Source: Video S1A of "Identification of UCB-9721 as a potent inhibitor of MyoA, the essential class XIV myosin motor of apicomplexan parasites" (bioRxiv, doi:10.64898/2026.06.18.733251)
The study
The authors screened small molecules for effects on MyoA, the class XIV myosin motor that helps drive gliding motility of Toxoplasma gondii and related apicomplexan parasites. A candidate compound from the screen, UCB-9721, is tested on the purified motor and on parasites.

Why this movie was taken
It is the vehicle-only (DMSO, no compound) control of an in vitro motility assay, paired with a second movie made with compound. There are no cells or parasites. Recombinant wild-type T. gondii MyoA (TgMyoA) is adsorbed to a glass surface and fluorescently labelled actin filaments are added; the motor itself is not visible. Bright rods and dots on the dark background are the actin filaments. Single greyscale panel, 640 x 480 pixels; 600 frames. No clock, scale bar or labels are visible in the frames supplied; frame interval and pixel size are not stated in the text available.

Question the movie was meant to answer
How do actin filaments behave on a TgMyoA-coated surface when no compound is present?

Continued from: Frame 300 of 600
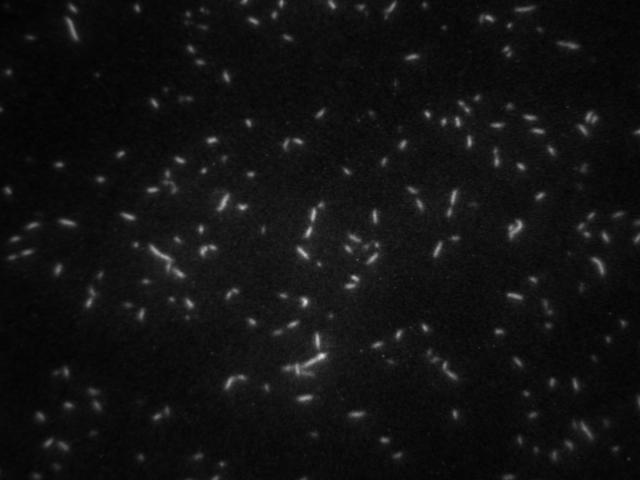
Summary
Surface-bound TgMyoA slides actin filaments. Heads, presumably many per filament, take turns binding and pulling, so each filament stays near the glass and travels along its own length. From frames 1 to 28 onward, filaments move in all directions, and resolved ones cover a body length in roughly four to eight frames. Leading tips swing and the bodies follow, as in the long filaments of frames 75–113. Crossings form and part without lasting bundling: a knot opens by frame 45, a bright clump at 52–53 disperses by 55, and an apparent corner separates by 116. Tight turns bring little net progress: one filament winds through curls at about 16–31 before sliding away, and another loops through a ring at 143–150 and reopens. A nearly straight filament also pauses at 28–32. A small minority, about one detected object in twenty or fewer, stays put for 15 frames; most are small and dim. Frame 151 is frame 1 again, and the whole file is four identical passes of 150 frames, so my notes after frame 150 are second views of the same events.

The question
Without compound, filaments on TgMyoA slide robustly and in no shared direction. They turn by following their leading tips, pass through contacts and are delayed only locally. Frames 1–28 establish motion, 37–113 show persistence and steering, and 116–150 show it continuing, with typical speed only about 5% lower at the end. Motors, not flow, do this: in the study's R249A mutant movie, nearly all filaments stay in place. The movie answers the question clearly as a qualitative description. It carries no time interval or scale, so absolute speed comes from the study's legend, which gives an average of 4.5 µm/s here. Earlier work with this motor reported 4.6 µm/s and 92.5% of filaments moving (PMC10185354), in line with the few stationary ones here. The evidence is one stretch of 150 frames without a replicate, and alone it cannot show what UCB-9721 does.

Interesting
1. Filaments of similar length differ in speed by about one and a half times (frames 116–133), and length predicts speed poorly; the longest group is only about 10% slower. Patchy motor density or resisting heads could explain this. I am fairly sure of the difference but unsure of the cause. Track all filaments at several motor densities, and map motors with a fluorescent tag.

2. Sharp bends and curls bring little net progress, while gentle curves seem cheap. Part of this is geometry, since the ring at 143–150 keeps feeding its body after the tip. Part may be real slowing, as when the longest filament's front nearly stops and its rear bows (47–50). I am moderately sure of both. Measure the path of each leading tip with one end marked, and repeat after removing inactive heads by spinning the motor down with actin and ATP.

3. Two short segments travel in tandem through turns at constant spacing (116–150). One filament with a dim middle is likelier than a follower on the same path, but I am not certain. Two-colour actin and higher-resolution imaging would separate these.

